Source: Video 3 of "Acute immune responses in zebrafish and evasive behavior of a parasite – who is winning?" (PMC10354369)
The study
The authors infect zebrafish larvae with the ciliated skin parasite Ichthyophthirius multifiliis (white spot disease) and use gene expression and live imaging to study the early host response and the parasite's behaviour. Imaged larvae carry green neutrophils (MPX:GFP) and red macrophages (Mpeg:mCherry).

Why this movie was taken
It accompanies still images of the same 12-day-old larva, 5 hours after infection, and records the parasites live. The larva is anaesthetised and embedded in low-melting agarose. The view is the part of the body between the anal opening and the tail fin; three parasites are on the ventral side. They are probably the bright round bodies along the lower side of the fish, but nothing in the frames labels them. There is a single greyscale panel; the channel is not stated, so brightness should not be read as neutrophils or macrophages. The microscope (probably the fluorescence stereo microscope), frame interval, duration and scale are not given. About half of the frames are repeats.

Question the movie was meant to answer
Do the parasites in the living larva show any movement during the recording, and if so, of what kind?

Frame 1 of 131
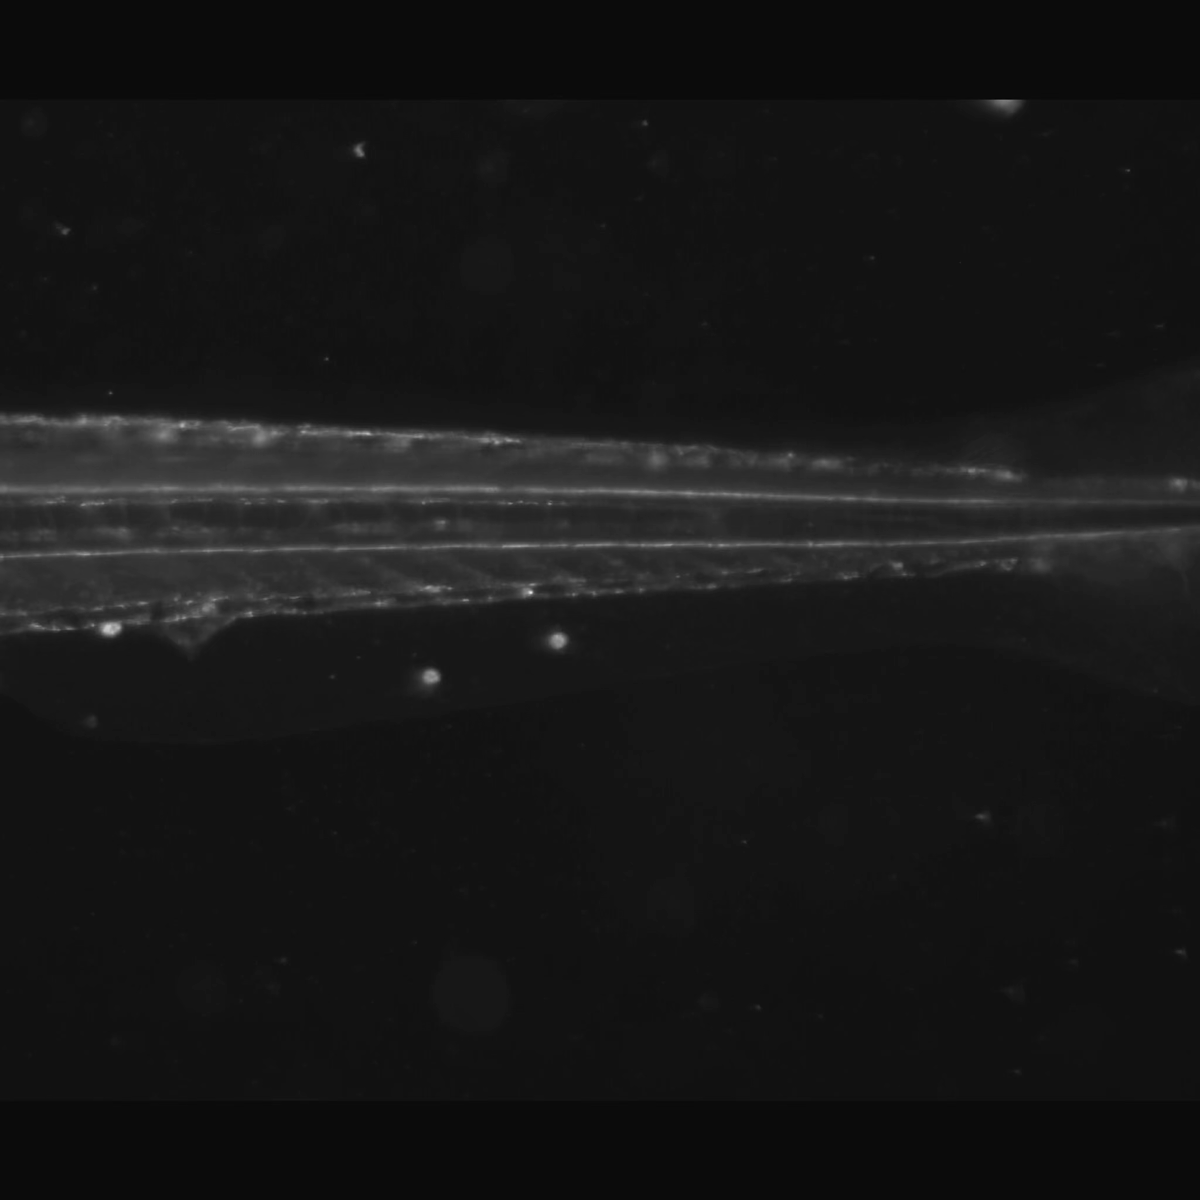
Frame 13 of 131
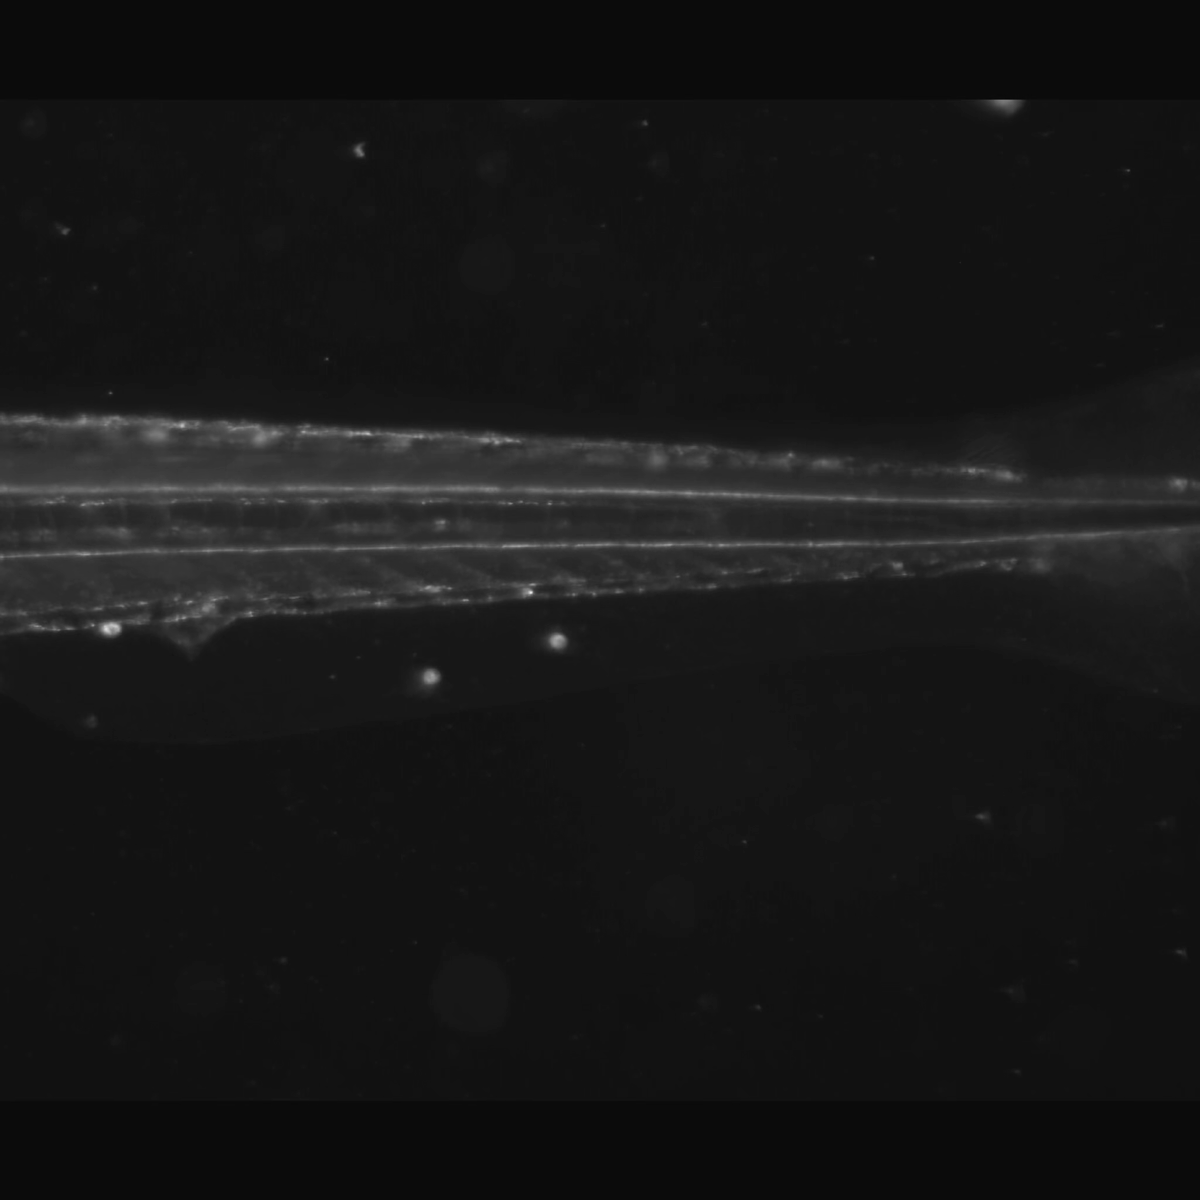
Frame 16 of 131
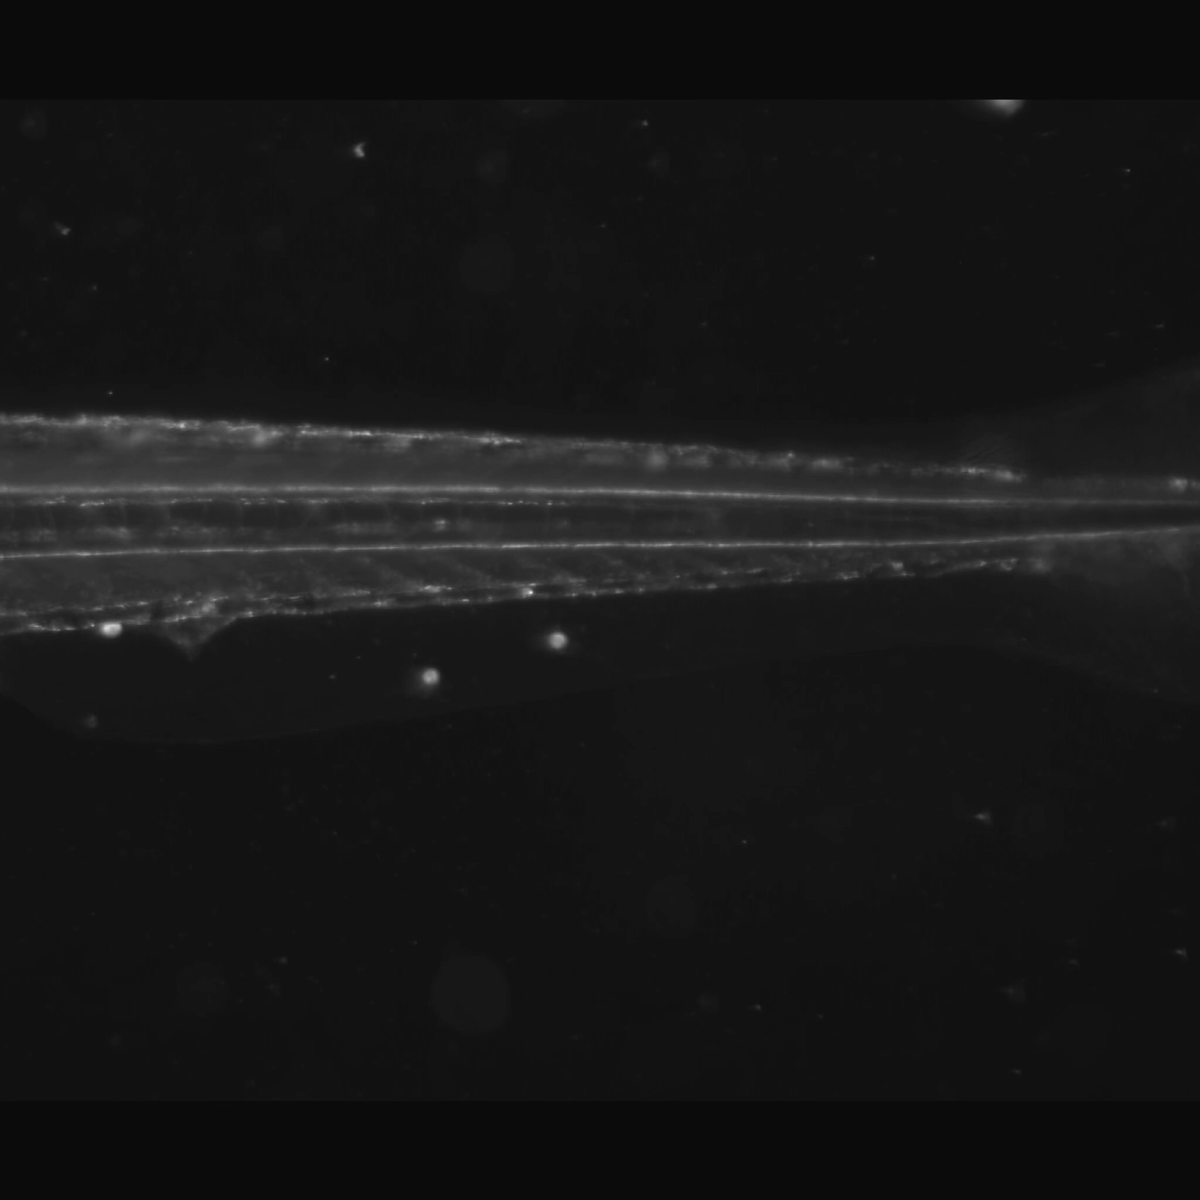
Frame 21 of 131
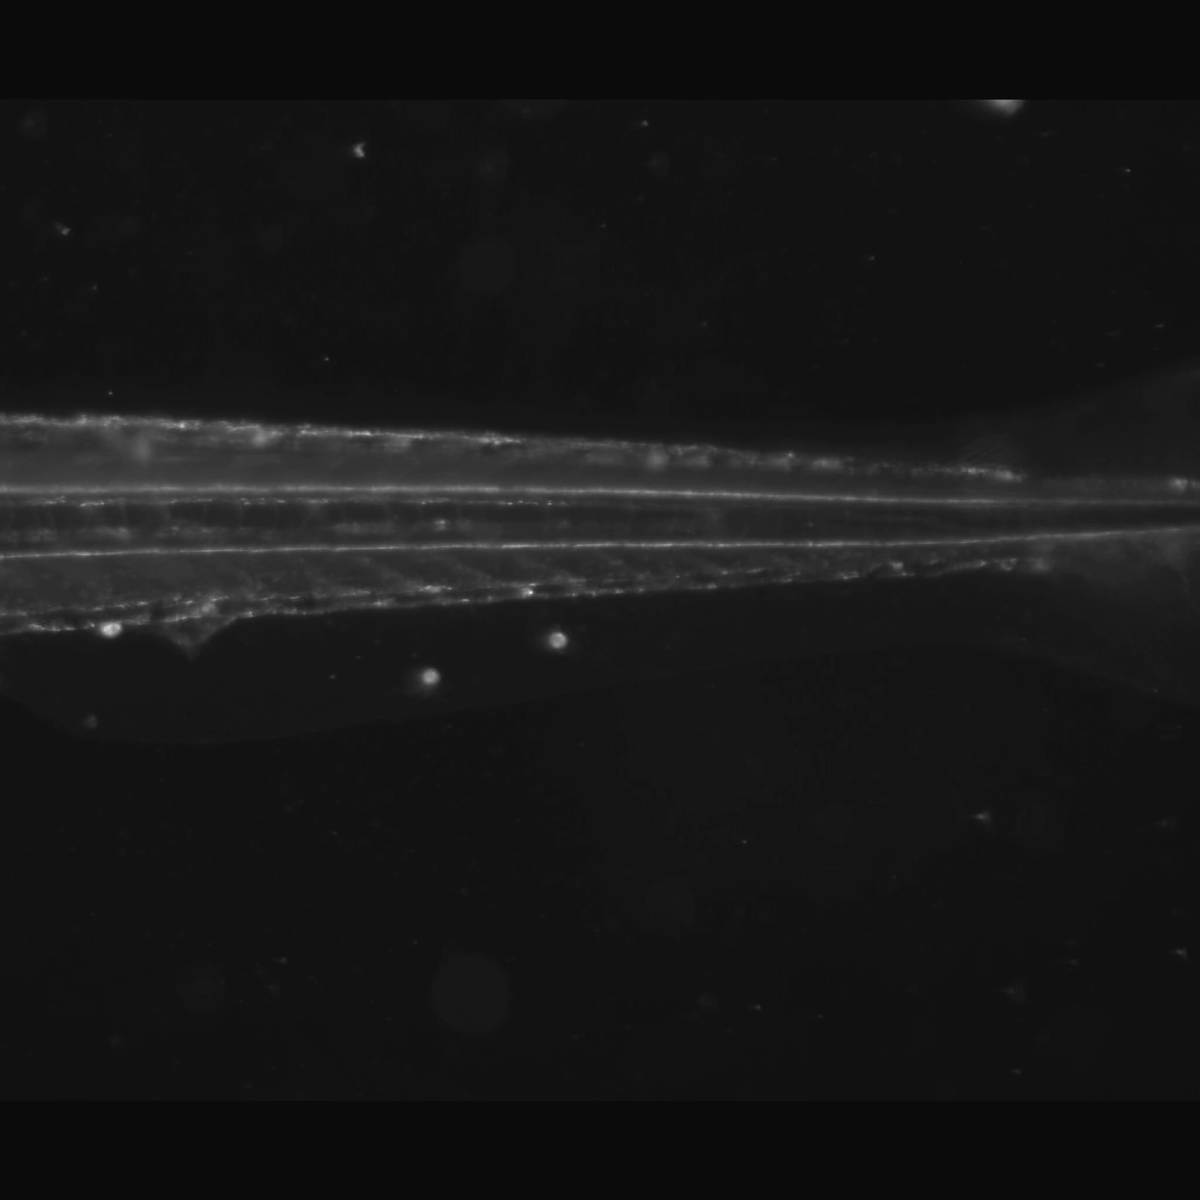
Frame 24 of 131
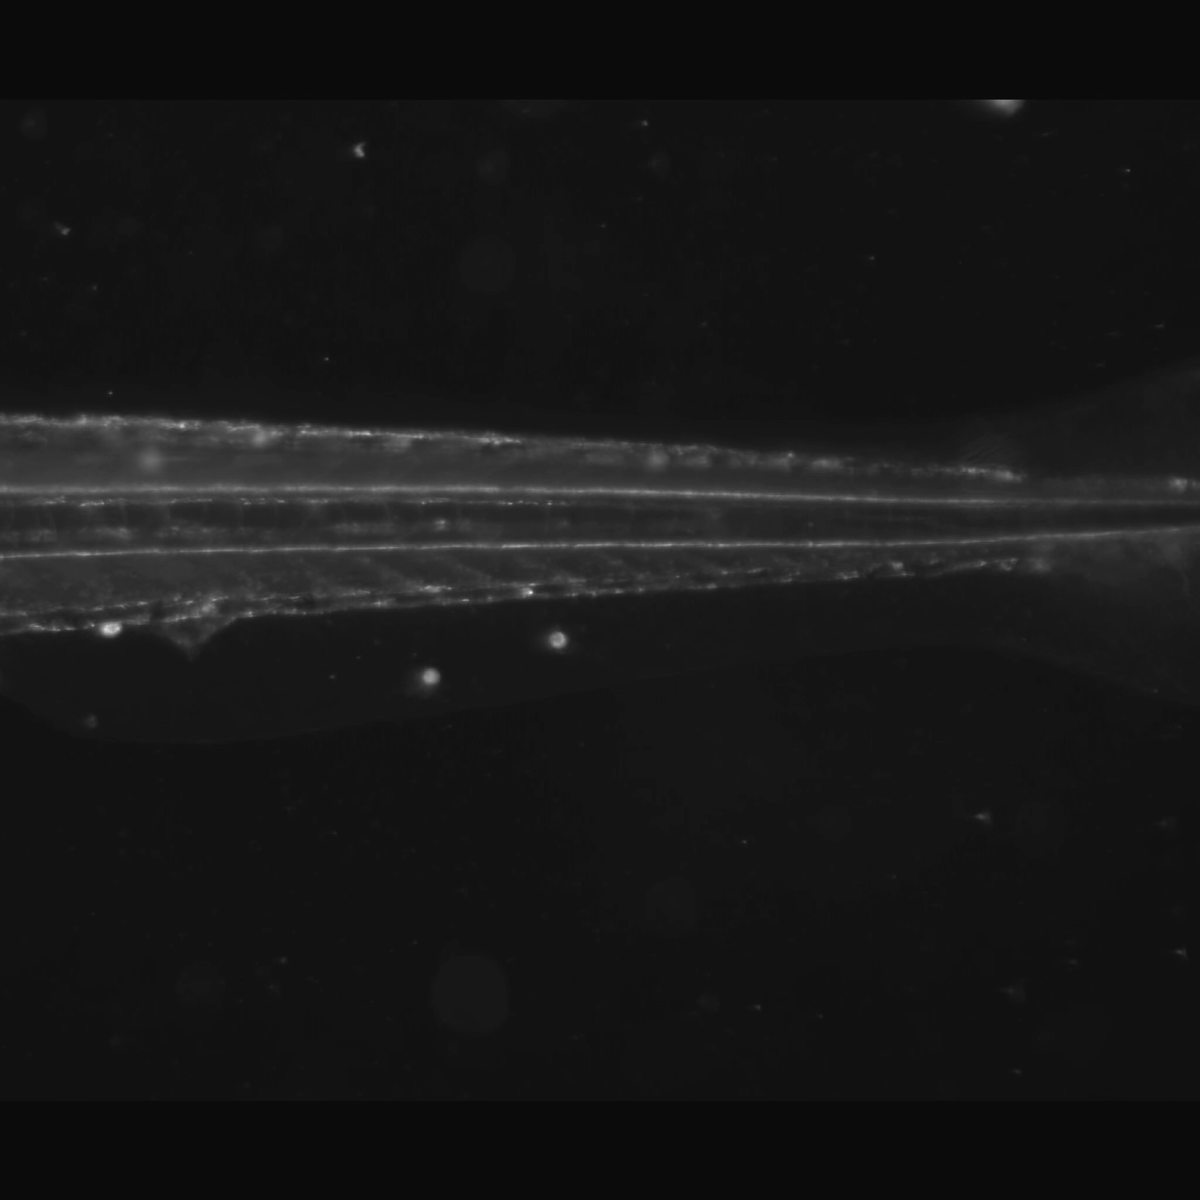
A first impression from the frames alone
An unidentified body makes a headward run, then a sharp turn ventrally and tailward. The body starts under the dorsal margin, moves headward and fades, then appears as a more distinct round blur lower over the muscle and travels ventrally and tailward, while the patch behind it is fixed. A motile fourth parasite still seeking a site, or a leukocyte in infected skin, would both be informative; neither is labelled here. It fades near the turn, so one cell leaving focus and another entering is a further possibility.

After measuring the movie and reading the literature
A probable fourth parasite wanders, then settles
In one fish larva said to carry three white-spot parasites in this view, one further parasite-sized body on the upper flank moves about 45 µm headward, turns sharply, moves about as far down and back, then stays near that place; it is probably a fourth parasite, but nothing labels it.

First, what could not be tested. No channel, parasite label, z-stack or frame interval is given for this movie, so the identity of the moving body is inferred from likeness, from one body in one larva.

What is seen is firm. The larva is described as carrying three ventral parasites. A further body on the dorsal flank slides headward by about 29 px, turns sharply near frames 16-19, and travels about 28 px ventrally and tailward to a place over the muscle by frame 24. It stays near there, still shifting and changing shape. Drift is half a pixel at most; four of four fixed patches move at most 1.2 px, and three of three labelled parasites move 0.3-3.9 px. The first reader's path is right.

The fade at the turn is probably one body spreading or leaving focus. There is one blob in 11 of 11 distinct frames, and light is about level while the peak drops. However, outlines overlap only weakly at the fastest steps (down to 0.19), and the light later rises by about 45%. An exchange of two bodies is unlikely but not excluded.

I read the body as a fourth early parasite, about 75% likely. Its sharpest size matches all three labelled parasites, and on an inferred scale it fits the authors' measurements. The strong foci of frame-to-frame change in the fish are the three parasites and this body. Its fluctuation after settling is above five of five fixed structures; with a background subtracted it lies among the parasites, but without that it is below all three. Rotation is not shown. Panel 6C, under white light, shows parasites as bright round bodies but not the bright phagocytes I compared.

The main rival is a leukocyte, about 15%. A macrophage in Figure 6B lies near the resting place, and the body is dimmer than the labelled parasites.

Figure 6C also has an unlabelled dorsal patch where the movie has only diffuse light. It may be the same body at another time, but the match was made by hand.

The source paper says that trophonts move under the epidermis and sometimes leave their space. Wandering is therefore known. What remains new is this one path, with its turn and stop, by a body not in the count of three. It did not recur in two other movies, which are not matched tests. What drove the turn, and in which layer, is untested.

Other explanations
1. Leukocyte, about 15%. For: a bright macrophage in Fig. 6B maps to about (147-151,446-449), near the final site; macrophages are many along the dorsal margin; the body is dimmer than 3 of 3 parasites; unknown frame interval means speed cannot exclude it. Against: Fig. 6C shows nothing bright at that macrophage, and the body is at parasite size, whereas phagocytes in Video 1 look about 10 µm across by eye.
2. Two bodies exchanging at the fade, about 5%. For: outline overlap falls to 0.19, and the signal ends about 45% higher. Against: single blob in 11 of 11 frames and a stepwise path.
3. Another organism or debris above or below the fish, about 4%. For: out of focus. Against: it stays over the flank.
4. Cell carried in a vessel, about 1%. Against: reverses, then stays for over 100 frames.
5. Drift or focus change of the whole view: excluded by static controls.

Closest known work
Nearest opened: PMC10354369 (source). Same parasite, host and movie; states rotation, movement under the epidermis and leaving the interstitial space. Left as new: one followed path with a turn and a stop, by a body not counted in this larva.
PMC7507210 (opened by passages): review; trophont rotates in its epidermal enclosure, antibody may induce an escape reaction. No tracked relocation in those passages.
PMC6133357 (opened by search words only): zebrafish immunity and neutrophils against I. multifiliis; hits were only in its references.
Jorgensen 2016 (cited by the source for movement under the epidermis): could not be opened; may already show such movement in adult fish.
Six searches and a seventh gave no title or opening that reports a tracked early trophont in a larva.

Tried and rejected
Drift: too small. Exchange of two bodies: unlikely, not excluded. First crops began at y=460 and missed the body. Raw patch correlation separated objects poorly; replaced by centred residuals, whose time correlations also fail to separate parasites from fixed patches, so no rotation claim. The small-window signal in a check falls to 0.54-0.76 of its start, against the level or rising 41 px signal; it subtracts a local quartile that a broad blob overfills, so a check was preferred. Patch (656,459) as a fifth parasite: weak focus in the map, but centred fluctuation 1.3% like fixed patches; dropped. Speed: no time base.

